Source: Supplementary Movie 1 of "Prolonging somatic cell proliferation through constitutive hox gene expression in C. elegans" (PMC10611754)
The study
The authors ask whether the level of hox transcription factors, mainly LIN-39, affects when somatic cells of the worm can divide. They look at vulval cells, sex myoblasts (SM) and the gonadal anchor cell, lowering or raising hox expression.

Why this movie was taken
It is the baseline description of LIN-39 made from its own locus (lin-39::zf1::gfp, tagged by CRISPR), without over-expression. A larva is held in a microfluidic device at 20 °C and followed from about late L2 to mid-L4. Top panel: LIN-39::GFP together with HMR-1::GFP (cadherin, at cell junctions; named only in the frame label), both in the same channel. Bottom panel: MCM-4::mCherry, a pre-replication complex subunit used as a marker of cells that are dividing or have not finished their lineage. Labels in the first frame mark the vulval precursor cells P5.p, P6.p and P7.p and an SM. Frames are 15 min apart; the clock (h:min) runs from 00:00 to 24:45. A scale bar is drawn; its length is not stated for this movie.

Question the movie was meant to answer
In which of the vulval and SM lineage cells is LIN-39 present, at what level, and does this change over larval development?

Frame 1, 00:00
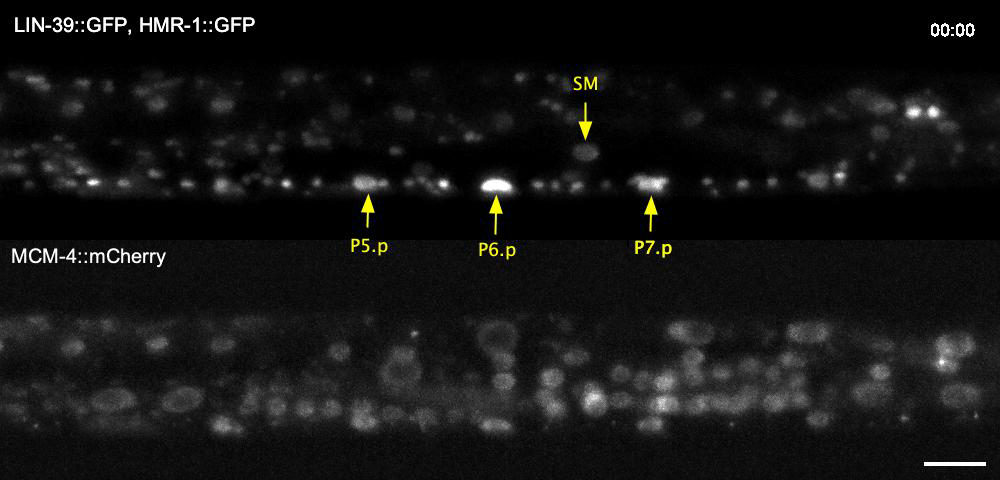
The vulva and the egg-laying muscles of this larva will come from two sets of precursors that are still undivided here: the epidermal cells P5.p, P6.p and P7.p along the ventral midline, and the sex myoblast (SM), a mesodermal cell lying just dorsal to them between P6.p and P7.p. From other work, the gonadal anchor cell sends LIN-3/EGF mainly to P6.p, Notch signalling then specifies its neighbours, and the three cells normally make 22 vulval cells in three rounds of division. Each SM also divides three times, to give vulval and uterine muscle. The hox factor LIN-39 keeps the vulval precursors competent and responds to RAS signalling; the movie asks whether its level changes as these lineages divide and then stop.

LIN-39 is already uneven: strongest in P6.p, where it reaches the top of the display range so its lead is a minimum, weaker in P5.p and P7.p, and faint in the SM. The P6.p peak fits early EGF/RAS input, though this frame cannot prove it. All three vulval precursors carry nuclear MCM-4, so they probably retain the capacity to replicate. The SM's own MCM-4 does not stand out from the gonadal nuclei around it; a very bright MCM-4 nucleus nearby lies ventral to it and is another cell. Many small LIN-39-positive nuclei along the ventral cord, probably postmitotic neurons, lack comparable MCM-4, whereas the clustered gonadal nuclei, probably germ cells, show MCM-4 with little LIN-39.

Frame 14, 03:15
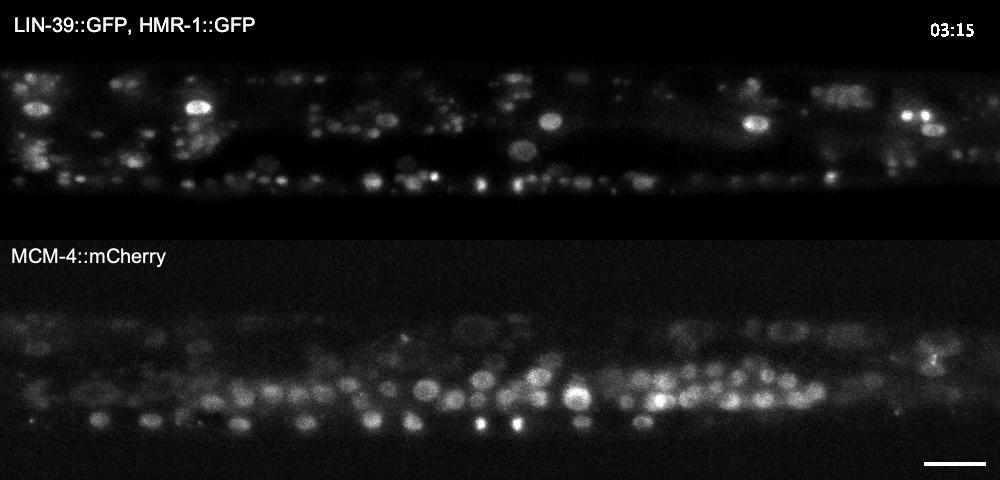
The vulval precursors complete their first division while the SM stays single, and P6.p, the cell with most LIN-39, goes last of the three. P7.p is two dense nuclei, fresh from mitosis, at 02:30; P5.p loses its nuclear outline at 02:45 and is a pair by 03:00; P6.p is still whole then and appears at 03:15 as two small, dense nuclei rich in LIN-39 and MCM-4. Their compactness suggests they have only just left mitosis. Retained MCM-4 in all six fits a lineage with rounds still to go. P6.p loses some of its LIN-39 before dividing, yet its daughters remain brightest, narrowly; compaction may exaggerate this.

More anterior precursors, probably P3.p and P4.p, divide earlier, giving pairs by about 01:30 and 02:15; from other work, these normally fuse with the hypodermis.

The SM moves anteriorly until almost above P6.p's daughters, with modest LIN-39. Posture may explain part of the shift, but it also advances relative to gonadal nuclei, consistent with FGF-guided migration known from other work.

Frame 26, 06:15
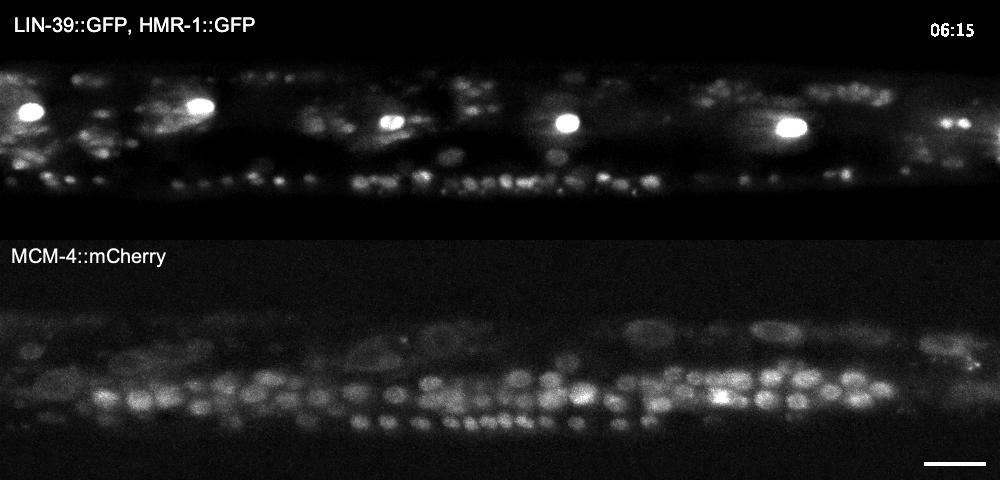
The vulval lineage completes its second round, and the SM its first, in the same half-hour. All six vulval daughters and the SM are still undivided at 04:45; by 05:15 about twelve vulval nuclei line the ventral midline, many narrow and dense as if just out of mitosis, and the SM has become two cells. P6.p's daughters had decondensed by 03:45, supporting the earlier reading that they had only just divided.

The vulval granddaughters re-expand and keep MCM-4, consistent with another round ahead. The anterior P3.p/P4.p daughters lose MCM-4, as expected for cells that have finished dividing. LIN-39 persists throughout the vulval lineage, but P6.p descendants no longer clearly lead. The SM daughters keep modest LIN-39 and move apart along the body; gonadal nuclei obscure their MCM-4.

Large dorsal nuclei, perhaps intestinal, brighten strongly without dividing. Without an independent marker, I would not assign this rise to LIN-39.

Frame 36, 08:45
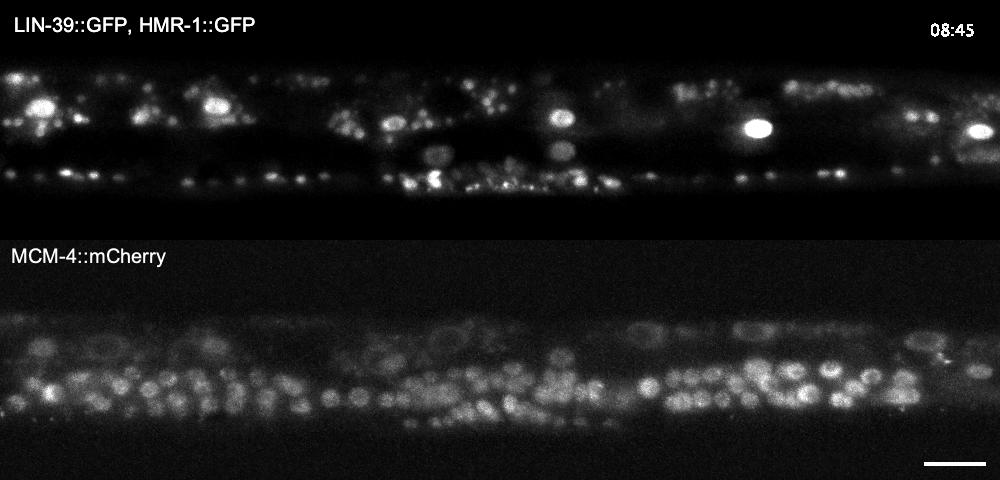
The vulval lineage begins its third division round at its outer edge, just as the flat row starts to fold. One of the outer P7.p granddaughters is a separated pair of small nuclei by 07:15; the outermost one smears at 07:30 and is two nuclei by 07:45. The two outer P5.p granddaughters split by 07:30 and 07:45. A nucleus just behind the centre also loses its compact MCM-4 at 07:30, probably in mitosis, whereas the two central nuclei stay single, dense and MCM-4-rich. In other work vulA, vulB and vulE precursors likewise divide before vulC and vulF (PMC4464634). The row shortens and its inner cells rise dorsally from about 07:30, probably the start of invagination; fine ventral puncta are probably HMR-1 at remodelling junctions.

After dividing, the outer cells lose about half of their MCM-4 above background within about 1.5 h, as expected on leaving the cell cycle, while their LIN-39 rises. The inner cells do the opposite: mostly P6.p-derived, they dim in LIN-39 and keep strong MCM-4, which also rules out defocus. High LIN-39 therefore goes here with cells that have stopped, and low LIN-39 with cells that have not.

Both SM daughters remain undivided, and their LIN-39 rises modestly, more in the posterior one.

Several large dorsal nuclei lose their GFP peak as MCM-4 becomes clearer at matching positions. If intestinal, they may be preparing to endoreplicate.

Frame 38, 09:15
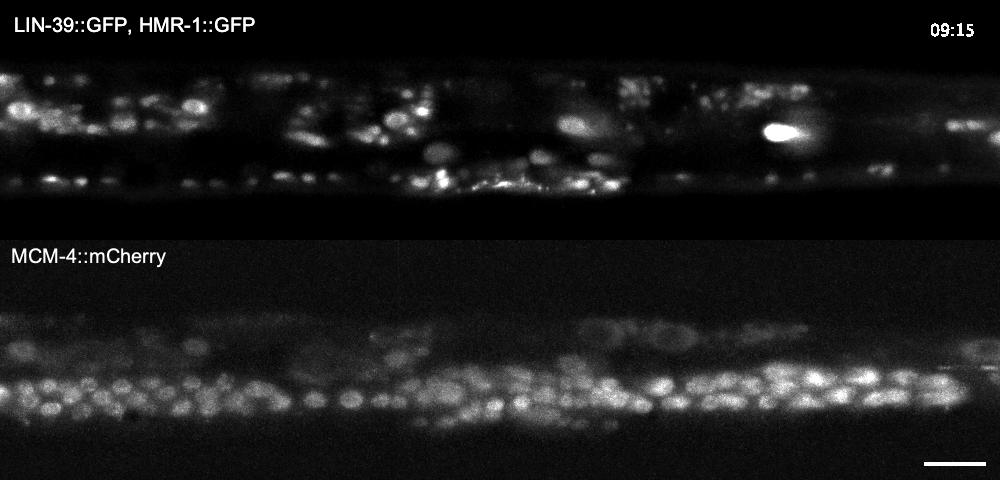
The posterior SM daughter begins the second division round of the sex-muscle lineage. Still one round nucleus at 08:45, it loses its sharp LIN-39 outline at 09:00, as expected if the nuclear envelope has broken down and the protein has spread into the cytoplasm. By 09:15 two smaller LIN-39-positive nuclei lie apart along the body axis. Its anterior sister stays single and round, so movement blur cannot explain the pair. Division comes about 4 h after the SM's own, and both products keep LIN-39.

The vulval cells keep the pattern of dim inner and brighter outer LIN-39, and the outer cells, already divided, keep low MCM-4. The two cells facing each other across the centre, probably vulF precursors by position, hold dense, bright MCM-4 in single nuclei, so they have not yet taken their third division. HMR-1 puncta along the ventral midline now look more like a continuous line, perhaps junctions joining at the apical surface, although the worm moved during this exposure.

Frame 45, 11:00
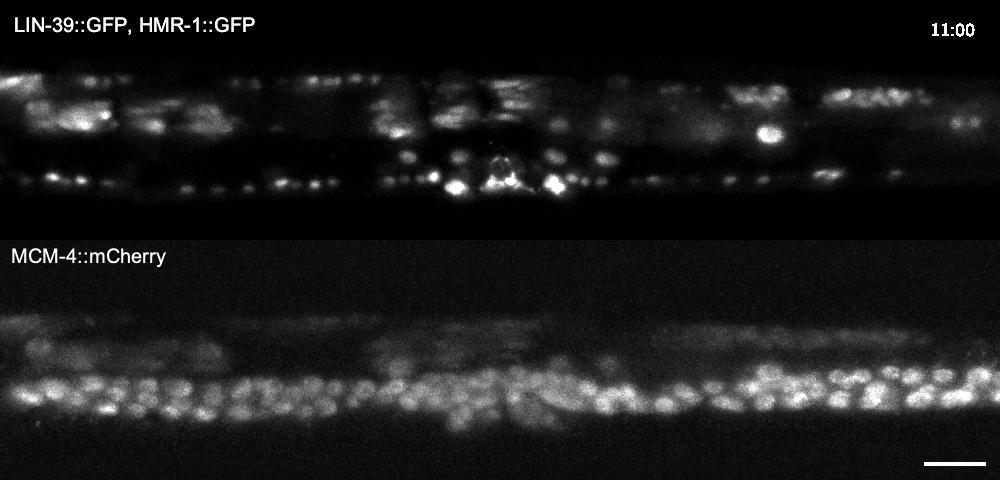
The sex-muscle lineage completes its second division and the innermost vulval cells take their third as the vulva folds into a lumen. The anterior SM daughter is a single round nucleus at 09:30, spreads at 09:45 and has become two LIN-39-positive nuclei by 10:00, about 45 min after its sister's division. The four SM products form two pairs flanking the vulva with nearly equal, moderate LIN-39. MCM-4 is on average higher at their positions than just beside them, so despite the overlapping gonad they probably carry it, as expected with one round left.

The two dense MCM-4 nuclei at the vulval centre, single until 09:30, abruptly lose their compact signal at 09:45 while outer nuclei in the same frame stay sharp, so they are probably in mitosis; by 10:00 only smaller nuclei border the cleft. Overlap prevents a full count, but the third round now spans about 07:15 to 10:00, outer cells first. If these are vulF cells, that order and the appearance of a narrow lumen match stage L4.1 in other work (PMC4464634).

The vulval row contracts toward its centre, gathering the bright LIN-39 outer cells into two compact groups. HMR-1 begins to rise dorsally at about 10:00 and forms a dome by 11:00, probably apical junctions lining the deepening invagination. Nuclei with MCM-4 stand on both sides of the cleft, and these inner ones show little LIN-39.

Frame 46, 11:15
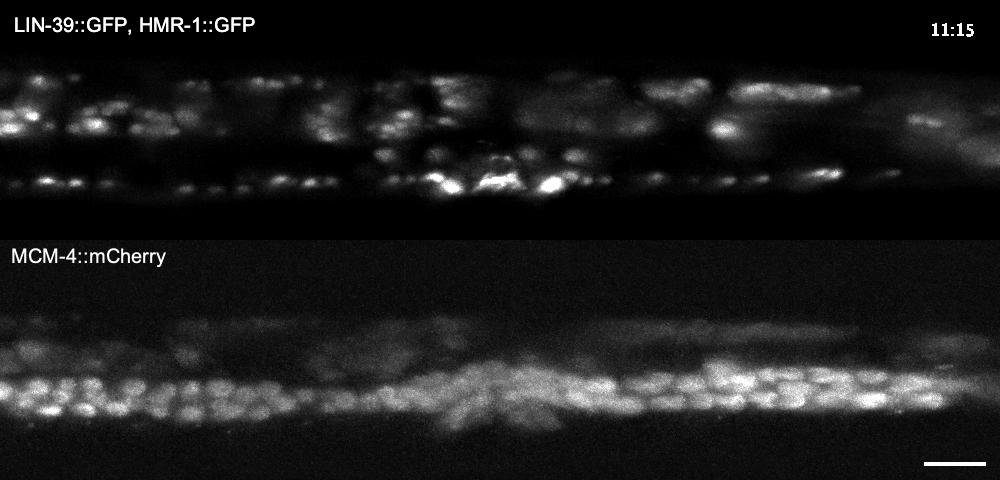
Vulval assembly and the sex-muscle lineage show no new step here: the main event is a body movement that slides the inner organs along the body wall. Gut and gonadal nuclei shift anteriorly, while the ventral-cord nuclei and the vulva, attached to the epidermis, barely move. The SM descendants shift by an intermediate amount and together, so they are probably being dragged with the neighbouring gonad, not migrating.

The four SM products stay as two pairs with moderate LIN-39, so their next round has not begun. The vulva keeps its HMR-1 dome and bright LIN-39 groups on either side; MCM-4 persists on both sides of the cleft, but movement smears the nuclei, so their apparent merging is not evidence of mitosis.

At 11:00, two fainter nuclei dorsal to the posterior SM pair carried both GFP and MCM-4. They could be descendants of the SM on the other side, which would suggest continued replication capacity, but their identity is a guess.

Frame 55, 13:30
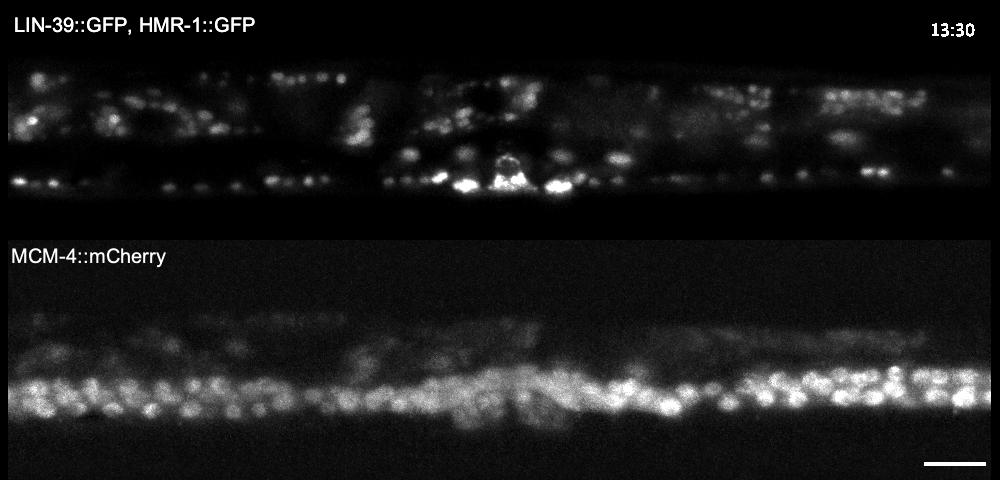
The vulval cells are now reshaping a folded row into a tube, while the sex-muscle lineage grows between divisions. The bright LIN-39 outer groups move slightly closer together across the midline, and the junctions between them narrow: by 12:30 HMR-1 has resolved from a broad dome into a steep arch over a dark centre, on a bright base. This probably marks stacked cell rings with apical junctions facing a lumen, though LIN-39 nuclei at the base share the signal and cannot be fully separated from HMR-1.

I see no further vulval mitosis, so the third round is probably over. The outer LIN-39-bright groups keep only weak MCM-4, fallen further since 11:00, and the inner, LIN-39-poor cells form somewhat brighter MCM-4 clusters beside the cleft, still dimmer than germline nuclei. MCM-4 may simply outlast the final division for many hours.

All four SM products remain single and move slightly apart. Their LIN-39 has diverged: nearly equal at 11:00, the two outer cells have gained slightly while the two inner ones have dropped, so outer cells now exceed inner ones by about a third or more. MCM-4 tends to stay higher at their positions than in their surroundings, which would fit a lineage with one round left.

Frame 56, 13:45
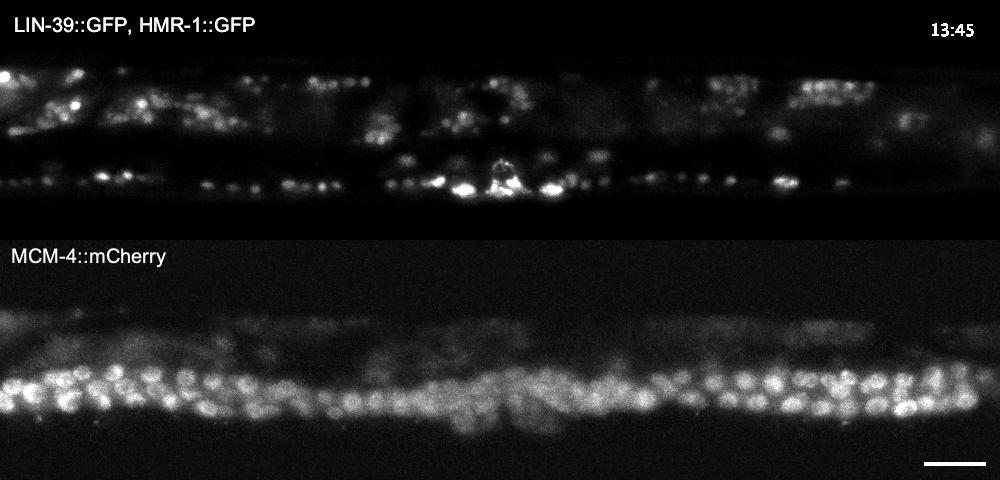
The larva has probably shortened along its length by contracting its body-wall muscles, rather than taking a new step in development. LIN-39-positive ventral-cord nuclei on both sides move toward the vulva, by more the farther away they start, so the posterior bright pair ends up about a fifth closer. This differs from the sliding at 11:15, when the cord stayed nearly still while the inner organs moved. MCM-4-positive germline nuclei also come in from both sides, so shortening affects the gonad as well as the body wall.

The vulva keeps its HMR-1 arch, dark centre and flanking LIN-39 groups almost unchanged, as well as MCM-4 on both sides of the cleft. All four SM products remain single. The posterior two lie closer to the vulva, most simply from body shortening rather than migration. All four look fainter, so the outer cells' LIN-39 gain noted at 13:30 needs later frames to confirm it.

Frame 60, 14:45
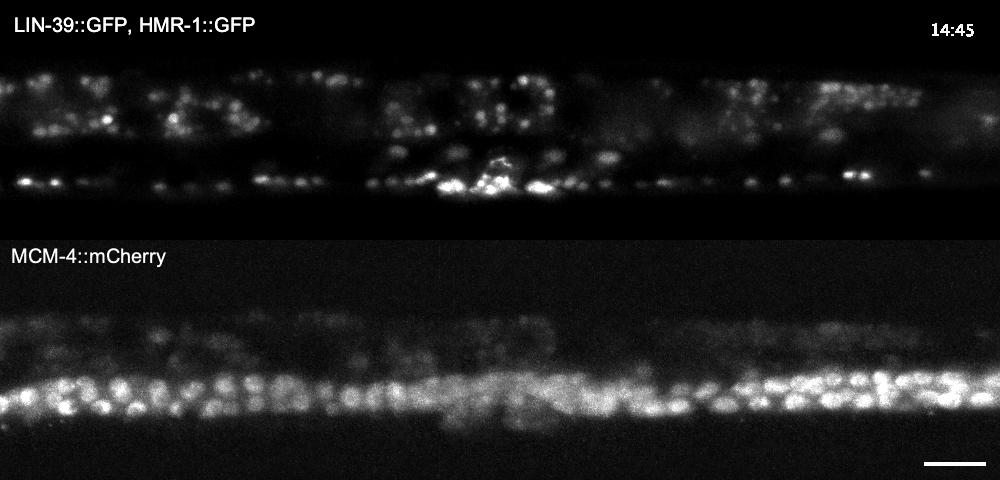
The larva has relaxed its body-wall muscles, so the shortening at 13:45 was a brief contraction. LIN-39-positive ventral-cord nuclei have already spread back out by 14:00, with the posterior bright pair about a quarter to a third farther from the vulva, and then hold their spacing for the rest of the hour.

The vulval lineage shows no further division. Its MCM-4 clusters on either side of the cleft hold nearly the level of 13:30: the anterior one dims by about a tenth, no more than it varies from frame to frame, and the posterior one barely changes. Cells that have finished dividing therefore do not shed MCM-4 quickly. The outer LIN-39 groups also keep their weak MCM-4; their LIN-39 stays at the top of the display range, so a modest change would be missed. The HMR-1 arch remains over the lumen but looks less regular at 14:45, which in one frame need not mean remodelling.

All four SM products remain single and are again easy to see. Only the posterior outermost clearly leads in LIN-39 at 14:45, so the outer–inner difference seen at 13:30 is only partly supported here.

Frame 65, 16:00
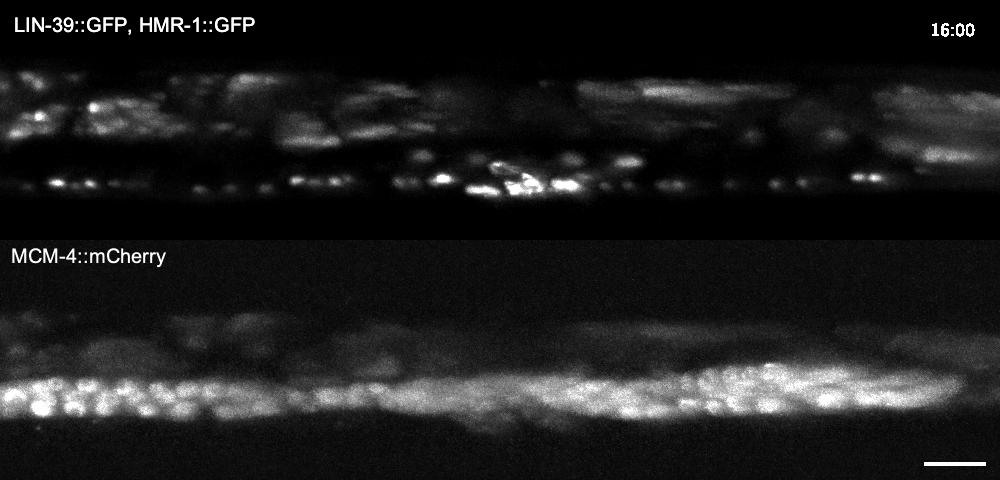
The vulva holds its tube shape and is mechanically tied to the gonad, while neither lineage divides. By 15:15 to 15:30 the HMR-1 arch is again smooth and steep over its dark centre, so its irregular look at 14:45 was not remodelling. At 15:45 the gonad slides posteriorly relative to the ventral cord, bringing its anterior end into view, and the arch leans posteriorly. By 16:00 the gonad has swung back, exposing its posterior end, and the arch leans anteriorly. The vulval apex is therefore probably already attached to the uterus, while its base stays in the epidermis; in other work the invading anchor cell makes this attachment (PMC8783044).

MCM-4 clusters remain distinct beside the cleft at 15:30, at about their level of 14:45. LIN-39 stays high in the flanking groups.

All four SM products are still single, about 6 to 7 h after their last division, longer than the 4 to 5 h before it. The outer cells again look richer in LIN-39, especially the posterior one.

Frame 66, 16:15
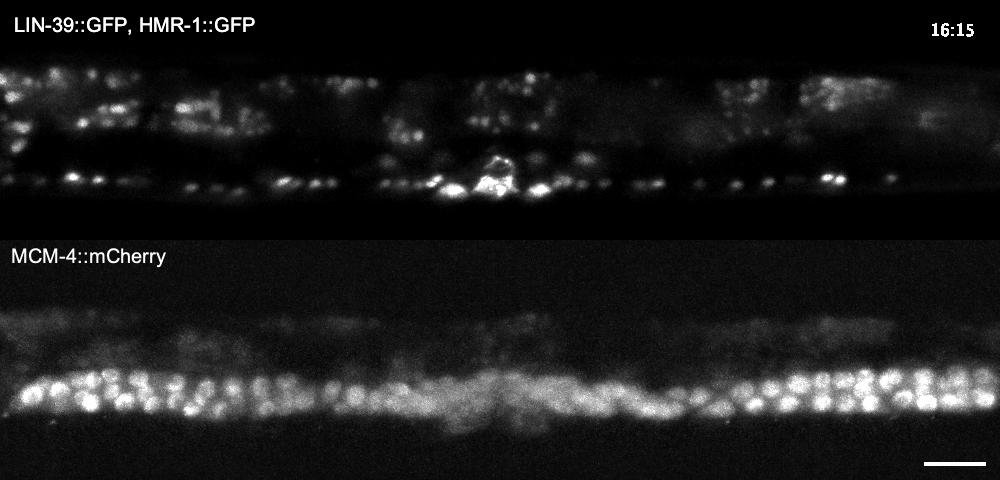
The gonad swings back toward its resting position, and the vulva straightens with it, so the anterior lean at 16:00 was elastic deformation rather than growth. The germline slides posteriorly relative to the ventral cord: its anterior end comes into view and its posterior end leaves the field. As it does, the HMR-1 arch returns upright over its base. This strengthens the case for an attachment between vulval apex and uterus. The posterior ventral-cord nuclei keep their distance from the vulva, though the anterior stretch looks slightly shorter.

MCM-4 is again visible as two faint clusters flanking the cleft, so the vulval cells have not lost it, while LIN-39 stays high beside the arch. Three SM products are clear and single, with the posterior outermost brightest; the inner anterior one is not resolved, which in one frame is not evidence of division.

The dorsal GFP streaks resolve into puncta in the now still gut, probably autofluorescent granules rather than LIN-39.

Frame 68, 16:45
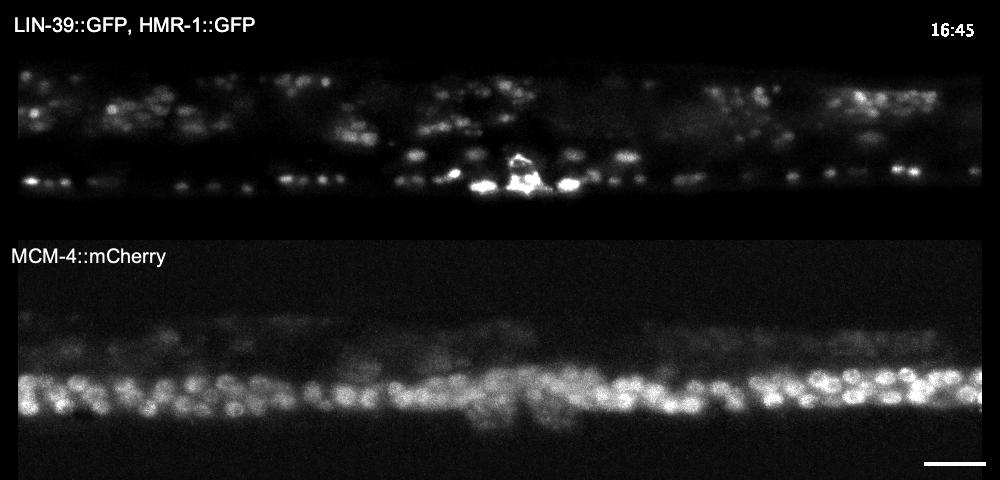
The larva lengthens again, probably by relaxing its body-wall muscles after a partial contraction at 16:15, and neither lineage divides. LIN-39-positive ventral-cord nuclei move away from the vulva in both directions, the posterior bright pair by roughly 15%, partly by 16:30. The germline now runs past both edges of the field, which fits lengthening better than another slide.

All four SM products are now resolved and single, so the inner anterior cell missing at 16:15 had not been shown to divide. The posterior two sit farther from the vulva, about in proportion to the body's stretch, so migration need not be invoked. LIN-39 looks higher in all four and strongest in the outer ones, though sharper focus may contribute.

Two MCM-4 clusters flank a distinct cleft at about their level of 15:30, so the LIN-39-poor inner vulval cells retain MCM-4 many hours after their last apparent division. The LIN-39 groups stay bright, while the HMR-1 arch looks narrower and more pointed, perhaps because the vulva is stretched too.

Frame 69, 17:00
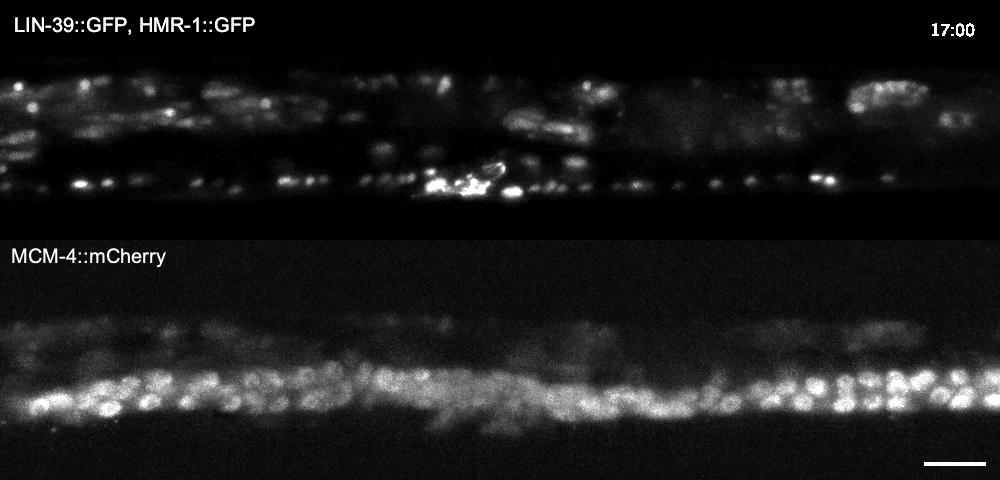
The larva contracts its body-wall muscles again and the gonad pulls the vulval apex posteriorly, without a new developmental step. LIN-39-positive ventral-cord nuclei draw toward the vulva from both sides, roughly a fifth closer anteriorly and a tenth posteriorly. The anterior end of the MCM-4-rich germline comes into view while its posterior end stays outside the field, so a posterior slide probably adds to the shortening. The HMR-1 arch leans the same way over its epidermal base, again supporting attachment between vulval apex and uterus. The tilt exposes the arch as an oblique loop, probably the junctions of an apical cell ring around the lumen.

All four SM products remain single and keep nearly their spacing around the vulva. The anterior pair now looks faint, so the general LIN-39 gain at 16:45 was probably largely focus or posture. LIN-39 stays high beside the vulval base; MCM-4 persists on both sides of the cleft, but blurring makes its level uninterpretable.

